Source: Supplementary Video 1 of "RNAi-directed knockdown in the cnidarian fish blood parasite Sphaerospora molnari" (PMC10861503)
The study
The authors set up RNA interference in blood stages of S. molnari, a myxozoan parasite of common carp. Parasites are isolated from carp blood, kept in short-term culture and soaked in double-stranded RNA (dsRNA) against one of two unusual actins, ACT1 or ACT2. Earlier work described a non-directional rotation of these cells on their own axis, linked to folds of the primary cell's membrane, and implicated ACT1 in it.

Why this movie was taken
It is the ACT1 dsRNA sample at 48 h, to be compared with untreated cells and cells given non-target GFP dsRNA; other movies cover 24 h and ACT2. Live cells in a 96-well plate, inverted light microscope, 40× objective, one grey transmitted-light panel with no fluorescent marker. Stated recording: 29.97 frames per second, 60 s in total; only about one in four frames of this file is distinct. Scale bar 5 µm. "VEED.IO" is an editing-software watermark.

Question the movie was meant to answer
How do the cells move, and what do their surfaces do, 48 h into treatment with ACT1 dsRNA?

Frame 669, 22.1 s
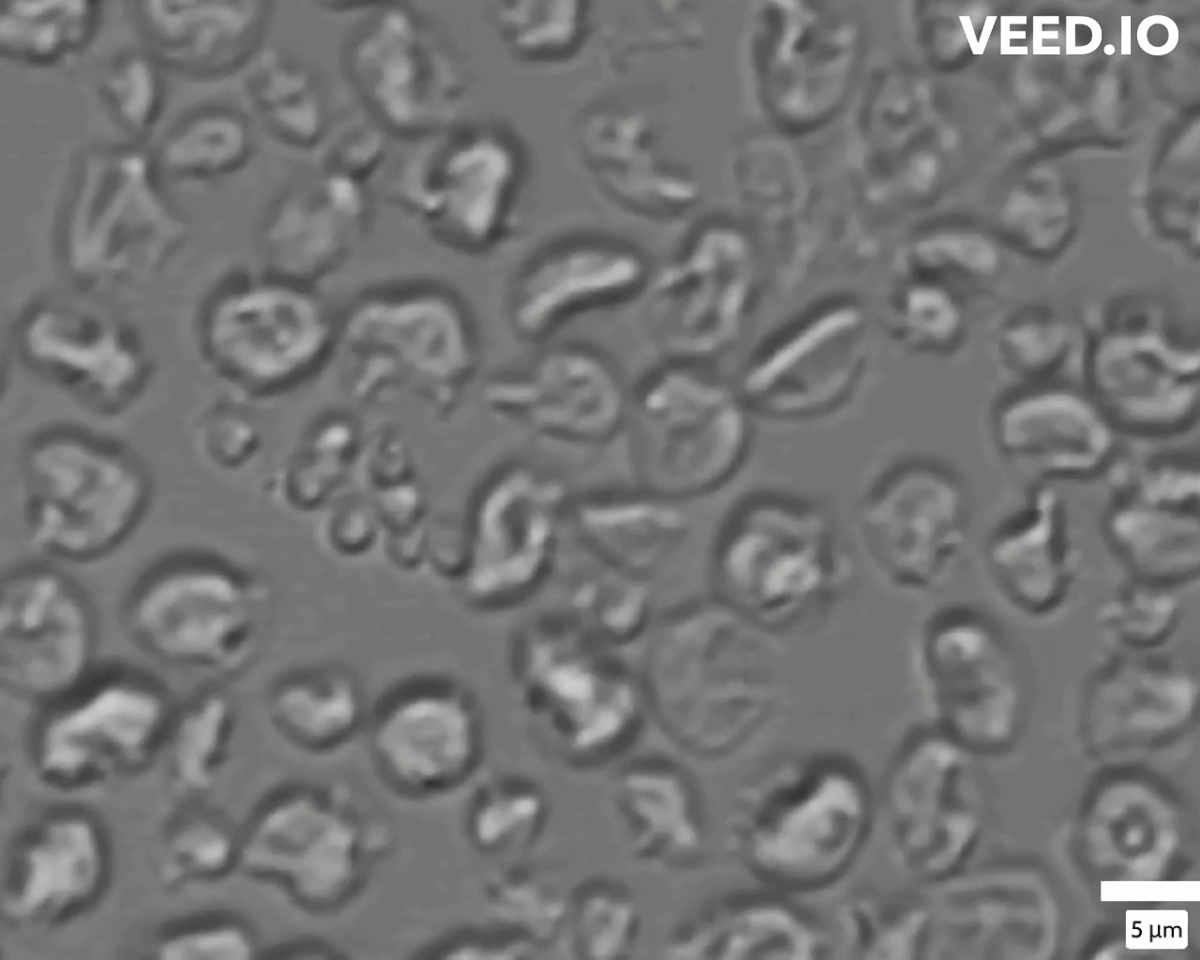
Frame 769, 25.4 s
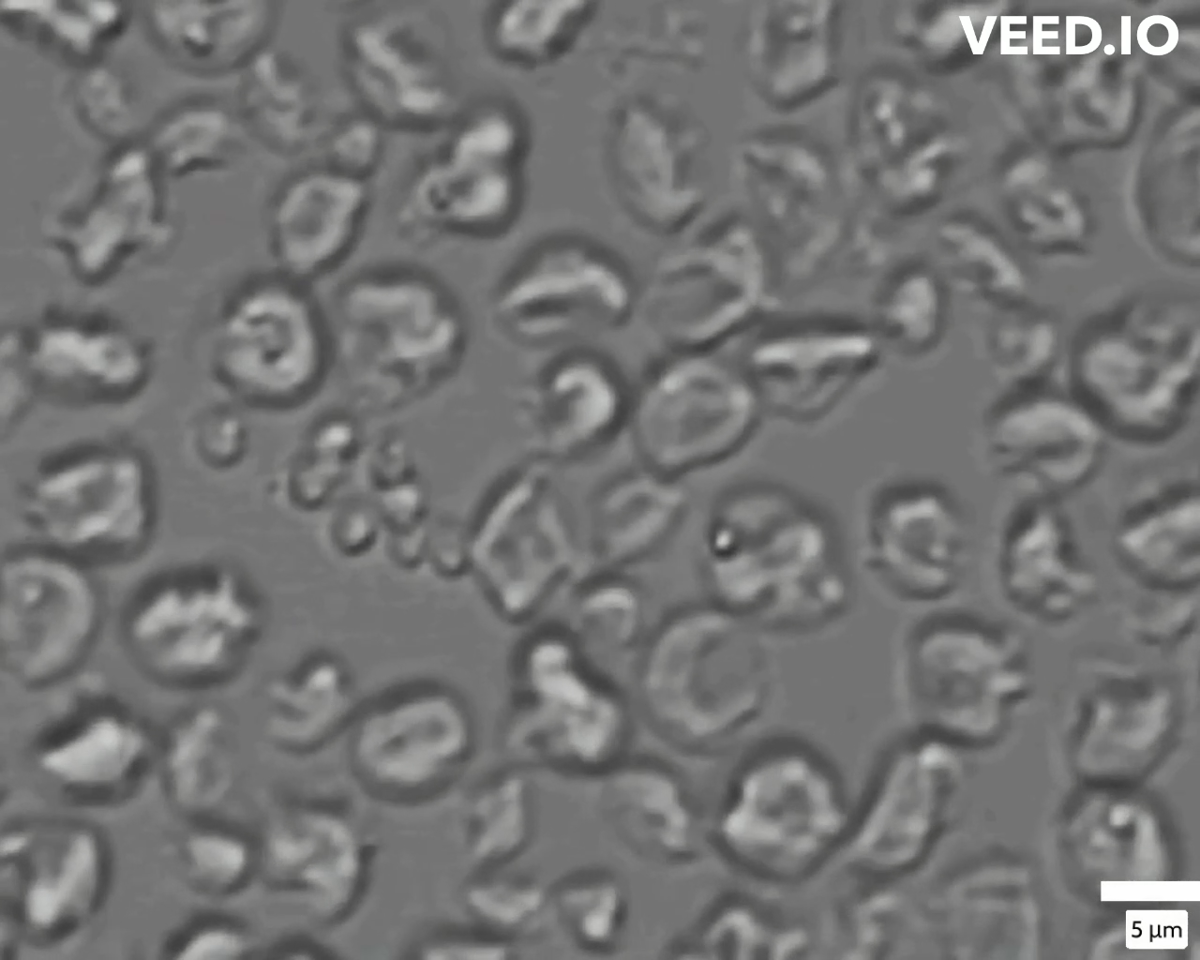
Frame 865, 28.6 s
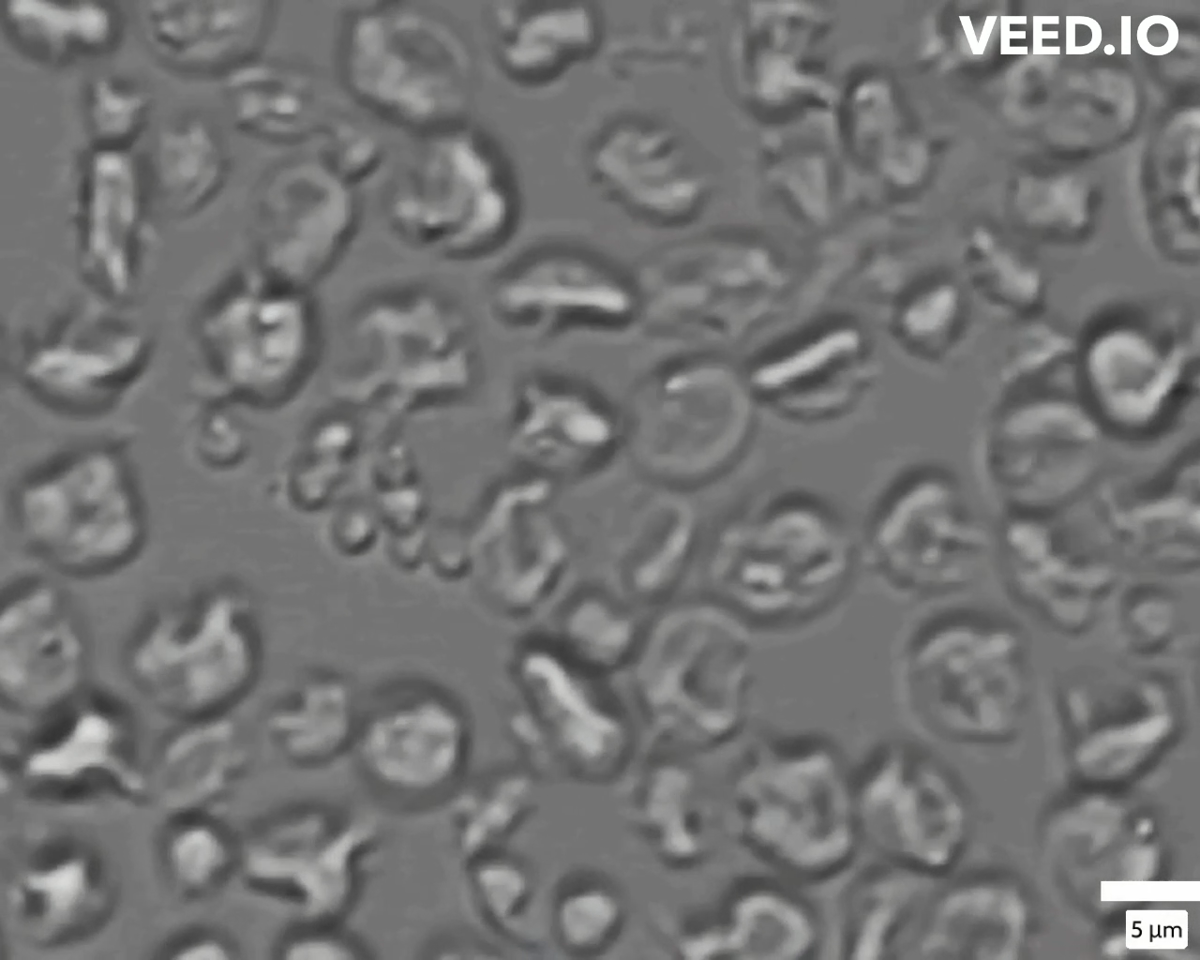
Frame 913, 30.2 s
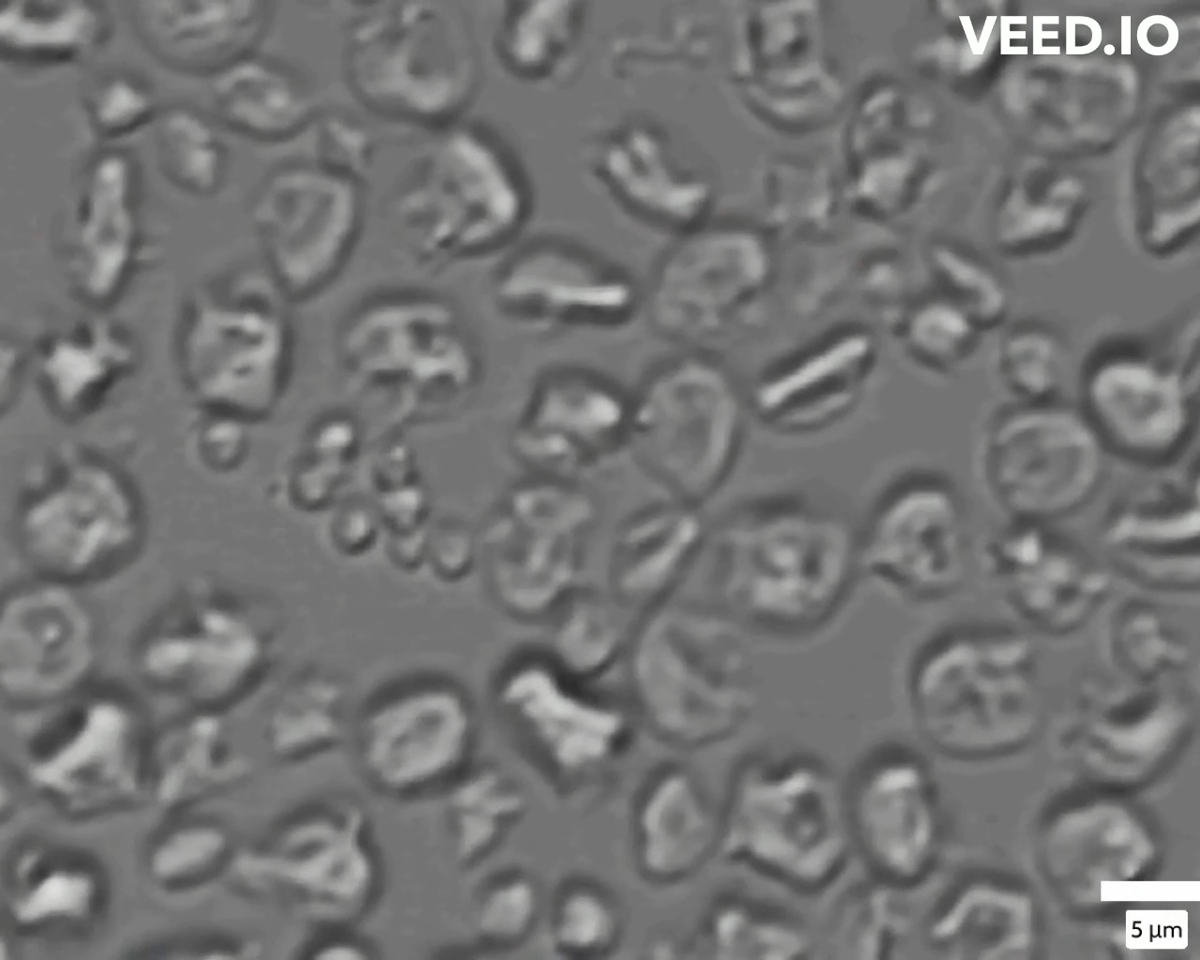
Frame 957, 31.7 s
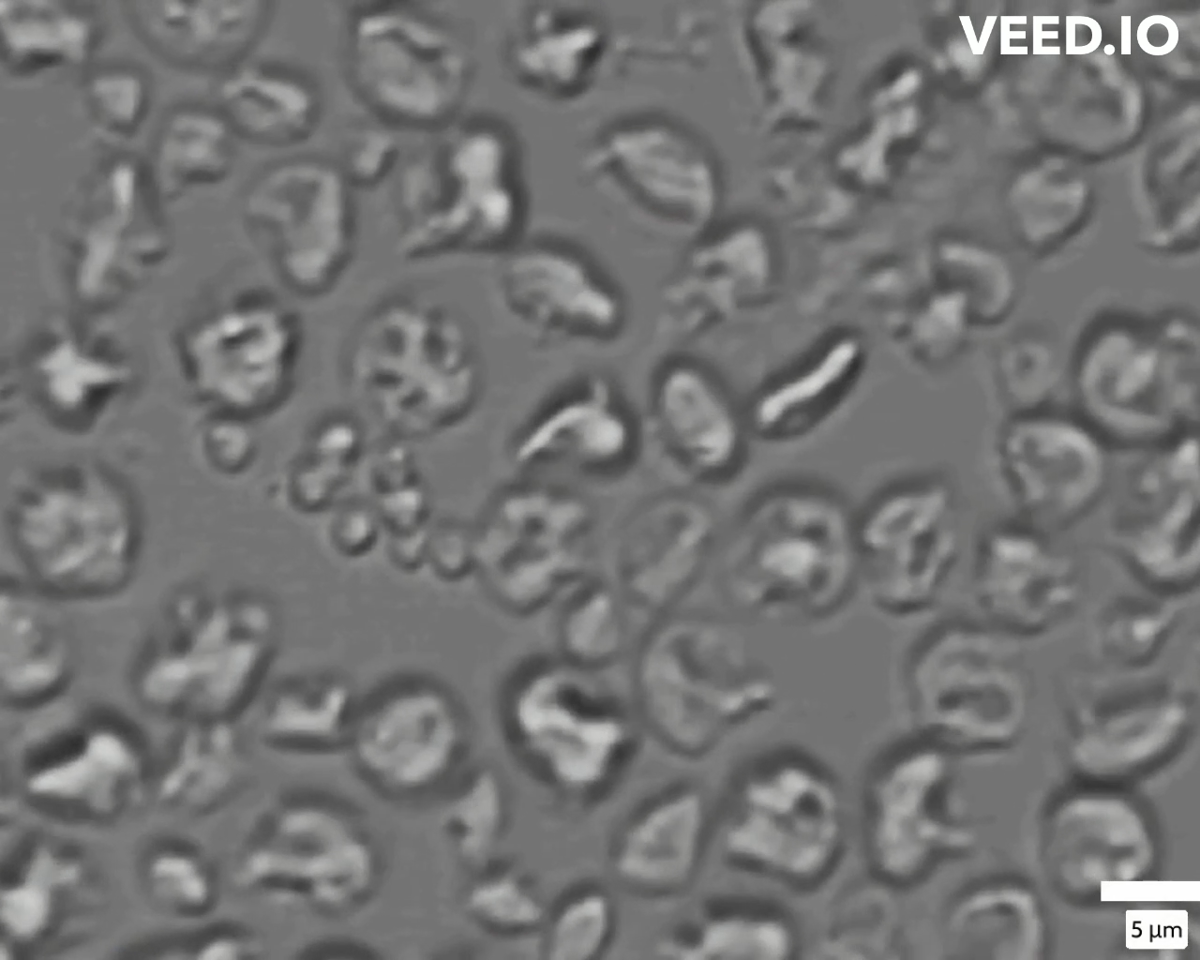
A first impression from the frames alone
A rod-shaped parasite holds nearly one long axis for about 30 s before opening into a disc. Seen: the cell narrows to a blade by 22.1 s and is still a rod at 54.8 s, with partial openings around 33.6 and 39.4 s, and its long axis stays oblique in nearly the same direction throughout; it is a disc by 56.6-58.5 s. Its elongation is itself an orientation landmark, so the granule cell is not the only one that reports turning. Inference: the folded or edge-on state outlasts the published 0.5-1 s fold lifetime by more than tenfold, and in-plane turning is nearly absent although the outline keeps flexing. It may be a sheet locked in a folded state, or a flat cell balanced on edge and attached along one line.

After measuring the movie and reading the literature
One parasite keeps its axis while its sheet flaps
In one sample treated to lower an unusual actin, one parasite kept its bright edge pointing nearly the same way for about 30 seconds, while the thin sheet beside that edge closed, opened and appeared on the opposite side; whether the treatment caused this is untested.

What could not be tested comes first: there is no depth imaging, no replicate field and no usable GFP 48 h control, and field-wide measurements do not separate this sample from the ACT2 sample. The finding is one cell in one movie, with a weaker second cell.

Blood stages of S. molnari tumble on the spot, driven by folds that come and go within about a second. The paper says 48 h of ACT1 dsRNA removes axial turning while folds continue.

The orientation claim holds for this cell. At about 0.13 s steps its bright ridge stays around 36 deg from 25.5 to 55.5 s (R 0.94, largest step 28 deg, cumulative range 50 deg). It drifts, from near horizontal at 25 s to above 50 deg near 40 s, and a closed-outline mask gives weaker persistence (20 s R 0.84).

The 'rod' claim needs correcting. The ridge is often one edge of a faint D-shaped sheet, and the longest strongly elongated run is 11.5 s. The sheet is on the lower right until about 45 s, on the upper left until 53 s, then returns as the cell opens to a disc. This argues against a sheet locked shut. A flat cell seen edge-on and flexing about a lasting edge fits best; a standing crease with alternating flaps is the main rival.

A second rod in the field held another axis for about 14 s, which argues against a lighting artefact here. The one blade followed in untreated 48 h reoriented more (20 s R 0.56). Elongated ridge windows that persisted were 16 of 46 in the main movie (overlapping windows, not cells), 0 of 22 in untreated 48 h, 0 of 6 in ACT2 48 h, and 28 of 34 in Video 6, where shading biases the ridge. By outline, 17 of 26 here, 0 of 3, 24 of 50 and 2 of 11. Outline-axis memory at 5 s is 0.35 here, 0.35 ACT2 48 h, 0.30 Video 6, 0.28 ACT1 24 h, 0.08 untreated 48 h. Untreated 48 h is the outlier, so an ACT1 cause is not shown.

Supplementary Videos 3 (GFP 48 h) and 6 (untreated 24 h) are the same recording, r about 0.985 at 7 of 7 times, with different scale bars. This weakens any comparison with that control.

Verdict: a real, well-tracked illustration of what the authors state in words, with one unreported detail in one cell. Modest interest.

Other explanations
1) Standing crease (long-lived fold) with flaps opening on alternate sides (about 30%). For: V-shaped profiles at frames 1429-1597. Against: late opening to a disc with the ridge as one rim. The published 0.5-1 s lifetime is for transient protrusions, so the 'tenfold longer' comparison is not like for like.
2) Confinement or contact with a neighbour (about 10%, may add to the others). For: the left end repeatedly touches a neighbour. Against: right side borders open space.
3) Oblique-illumination artefact fixing the ridge direction (under 5% for this cell). It is strong in Video 6 and ACT2 48 h (population ridge-axis R 0.65 and 0.72, against 0.14 in the main movie). Against it here: the second rod points another way, and moment-based outline R agrees (0.94).
4) Identity swap or unsampled half-turn (under 5%) for 25.5-55.5 s.
5) As a rival to the ACT1 cause rather than the geometry: ordinary behaviour or field conditions. Not excluded. Outline-axis autocorrelation at 5 s is 0.35 here, 0.35 ACT2 48 h, 0.30 Video 6, 0.28 ACT1 24 h, 0.08 untreated 48 h. Persistent outline windows are 17 of 26 here, 24 of 50 in ACT2 48 h, 2 of 11 in Video 6, 0 of 3 in untreated 48 h, and none elongated enough in ACT1 24 h.

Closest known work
PMC10861503 (source; passages, Figures 1, 3, 4 and supplement text opened): same cells, same loss of axial turning with folding retained; differs in having no single-cell orientation trace, no blade duration and no side-switching sheet.
PMC5159882 (nearest other paper; passages opened): defines membrane-fold-induced tumbling, folds retracting in 0.5-1 s, 'the membrane shifting as a whole', speed reduced by cold or viscosity while folds still form, motion without surface attachment. It thus already shows that rotation can slow while folding continues; it does not, in the passages read, describe a fixed-axis edge-on cell.
Left as new: in 1 cell, the sheet changes sides about a kept axis, with times and angles.
PMC3292617 and PMC6843538 (search abstracts only, not opened): other myxozoan motility. A search on edge-rolling and orientation persistence returned nothing relevant.

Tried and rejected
First all-cell ridge run used contrast scaled on blank end frames in Videos 2 and 3; discarded and rerun without blank tails and without Video 3 (a check gave no output). Ridge persistence in Video 6 (28 of 34 elongated windows) was not counted as fixed-axis cells because the whole population shares an axis (R 0.65) while outlines mostly do not persist (2 of 11); strips of its top candidates show changing shapes. ACT2 48 h: ridge 0 of 6, but outline 24 of 50 persistent; population outline R 0.38 suggests shared bias or touching cells, not inspected, so this stands against specificity. A lens in ACT2 48 h that looked fixed in stills tumbled (30 s R 0.36). A lens in Video 6 was intermediate (20 s R 0.74, 30 s 0.65). Two other tracked positions in the main movie were not rods: one gave no elongated window, the other an irregular cell with 20 s R 0.90 at aspect 1.87, so ridge R alone does not single out rods.

